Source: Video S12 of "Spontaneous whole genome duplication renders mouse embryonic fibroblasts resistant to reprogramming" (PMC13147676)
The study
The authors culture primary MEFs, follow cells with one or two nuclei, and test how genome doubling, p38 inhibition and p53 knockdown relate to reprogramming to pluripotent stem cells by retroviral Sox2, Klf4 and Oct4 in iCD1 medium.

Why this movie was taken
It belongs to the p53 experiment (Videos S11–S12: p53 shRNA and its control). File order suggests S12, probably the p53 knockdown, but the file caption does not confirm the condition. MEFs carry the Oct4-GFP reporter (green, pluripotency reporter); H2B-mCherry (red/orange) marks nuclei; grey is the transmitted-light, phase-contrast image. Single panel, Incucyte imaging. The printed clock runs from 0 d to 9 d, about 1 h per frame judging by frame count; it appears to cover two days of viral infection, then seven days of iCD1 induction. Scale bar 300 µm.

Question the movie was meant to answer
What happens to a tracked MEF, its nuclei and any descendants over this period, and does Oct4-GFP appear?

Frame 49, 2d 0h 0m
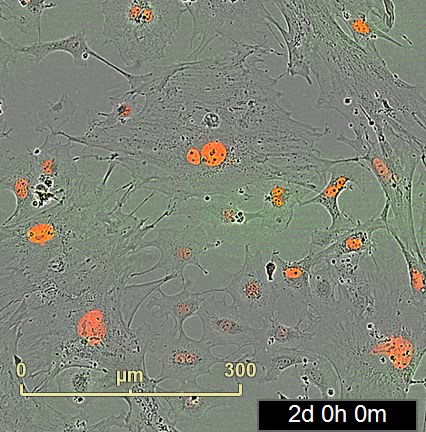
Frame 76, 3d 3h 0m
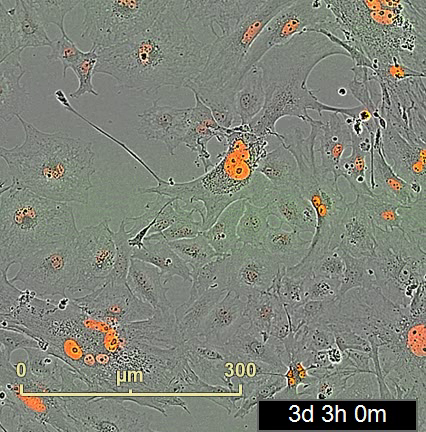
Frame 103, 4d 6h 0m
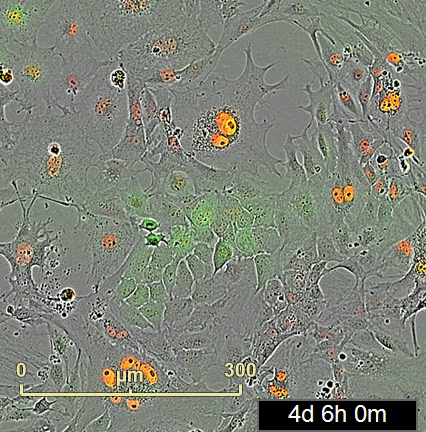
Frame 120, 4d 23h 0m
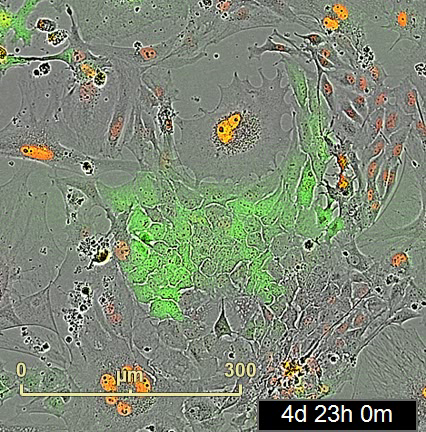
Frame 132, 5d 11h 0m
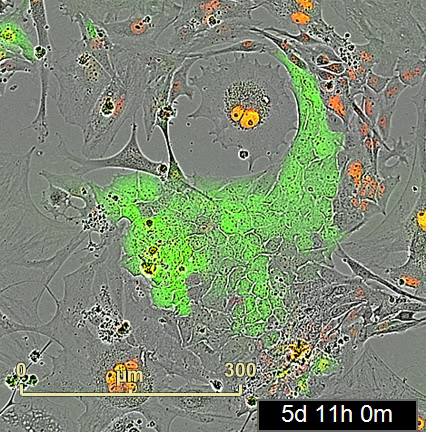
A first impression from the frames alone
Nuclear profiles multiply into a ring around a granular centre, apparently beyond the one neighbour nucleus taken in. Seen in frames: the cell has one large lobed nucleus at 2d 1h, about three profiles at 2d 19h, an elongated chain plus several round bodies at 3d 2h, a ring by 3d 8h to 3d 20h, and a cluster of about seven rounded nuclei by 4d 2h. The notes record uptake of one bright neighbour nucleus at 2d 7h to 2d 11h, which does not obviously account for this count. Inference: lobes may separate without mitosis (nuclear fission or budding), a missed mitosis may have left several nuclei, or more fusions may have occurred. Established knowledge: nuclei ringing a centre are typical of some fused giant cells with clustered centrosomes.

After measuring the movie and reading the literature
Giant fibroblast gains nuclei by repeated cell fusion
One giant mouse fibroblast went from one visible nucleus to six because neighbouring nuclei joined it in four separate episodes, most likely by cell fusion and not by its own nucleus splitting, and it then appeared to enter one mitosis that left two giant nuclei and small fragments.

What could not be tested comes first: there is no membrane, cytoplasm, lamin or centrosome marker, the red channel is a clipped overlay, and frames are hourly. One test went against the reading: the last nucleus to join, F, had not brightened by frame 86. The case is one cell.

A giant fibroblast in the lower left ends with a ring of nuclei. The first reader offered fission, a missed mitosis or more fusions. Frame-by-frame viewing favours more fusions. The 'large lobed nucleus' at frame 50 is two overlapping nuclei: B, nearly unlabelled, had appeared beside the original, A, at frames 26-29. A bright neighbour, C, joined at frames 56-60. A pale pair, D and E, came from below at frames 64-66, and pale F from the right at frames 72-76. These six account for the ring and cluster. The chain of small bodies is B, lobed and later rounded again. A small bud after frame 120 is unexplained.

Had D and E broken off A, they should have been bright at once. They were at background (3) at frame 62, 48-68 at frame 72, 110-128 at 86 and 150-177 by 110-122, with a pause near 86-104. B rose from 3-8 to 95 in about a day. So 3 of 4 nuclei that arrived pale filled with label; C was bright already. An unfused pale pair outside rose from about 40 to 60, with one reading of 78, so new viral expression may add a part. Overlap alone does not mean fusion: one nucleus elsewhere overlapped others and left unchanged.

No rounding was seen before the increase. The cell rounds at frames 133-135; then two giant nuclei and fragments replace the six. A common mitosis that pooled chromosomes is the likeliest reading, and is inferred.

In 1 of 3 other movies, MOESM8, a small paler nucleus docks on a bright one and brightens, though it was labelled from the start and debris later covers it. MOESM10 and the probable control MOESM13 hold multinucleate clusters of unseen origin. No link to p53 knockdown can be drawn.

The paper lists cytokinesis failure, slippage and endoreplication; I found no mention of fusion in the passages read or the supplement text. Figure 4F follows the green colony, not this cell. The nearest opened paper induced fusion in mouse fibroblasts and followed p53 and mitosis; spontaneous fusion with later mitosis is known in cancer cells. This is a new instance of a known process, of modest interest.

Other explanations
Amitotic splitting or budding of the original nucleus (about 3%): predicts bodies as densely labelled as the parent and a shrinking parent; D, E and F arrive pale with their own nucleoli while A, B and C remain, and B's lobes are reversible. Only the small bud after frame 120 could be a fragment.
Missed mitosis (about 2%): no rounding seen between frames 50 and 130; the rounding at 133 lowers the number of nuclei.
Neighbours lying over or under without fusing (about 5% for all of them; about 25% for F alone, since F stayed pale to frame 86): overlap without fusion does occur in this movie, but D and E stay in the moving ring from frame 66 to 130 and brighten.
Late viral expression in unfused neighbours (about 2% as the full account): the nearby unfused pair did rise by about half, so part of the brightening may be this.
Engulfment of cells: D/E arrive near dark particles (frames 64-70), but have clear outlines and nucleoli, persist and brighten; not excluded by membrane imaging.
Projection of lobes: true only of frame 50, where two nuclei overlap.

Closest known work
Nearest opened: PMC3248137 (passages): mouse 3T3 fibroblasts made tetraploid by induced cell fusion, p53-dependent loss after multipolar mitosis, instability with p53 suppressed. Same: mouse fibroblast fusion, p53, later mitosis. Left as new: spontaneous, serial joining in a primary MEF, followed by hourly imaging to six nuclei and then two giant ones, in 1 cell.
PMC6721694 (opened, passages): cancer cell pairs fuse spontaneously at 0.2-0.4% and at 4-7% after heat shock, then divide bipolar or multipolar; same fusion-to-mitosis sequence, different cells.
PMC13147676 (source, opened): spontaneous WGD in MEFs, three routes, no fusion found.
Search abstract only, not opened: PMC6095493 (histone H1 exchange between nuclei of a fungal heterokaryon), PMC4562906 (senescent human fibroblasts become multinucleate mostly by failed mitosis), PMC9957731 (polyploid giant cancer cells by endomitosis and nuclear fusion).

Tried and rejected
Integrated red as a conservation test: rejected because red clips, incoming nuclei enter the box and text overlaps. Watershed counts: oversplit large nuclei, so the count was made by eye. Third nucleus near the giant pair in MOESM10, frames 100-124: comes close and is not shown to join, not counted. GFP-positive binucleate cell of MOESM13, frames 120-175: nuclei only look lobed or covered by debris, not counted. Upper-right orange nucleus in the main movie: transient overlap, kept as the single negative control; one of its discs missed (frame 80). Central cell of the main movie: one large and one small nucleus with later lobing, not counted. A bright refractile cell from frame 154, gone by 171, may be this cell dying, but identity was not tracked and is not claimed.

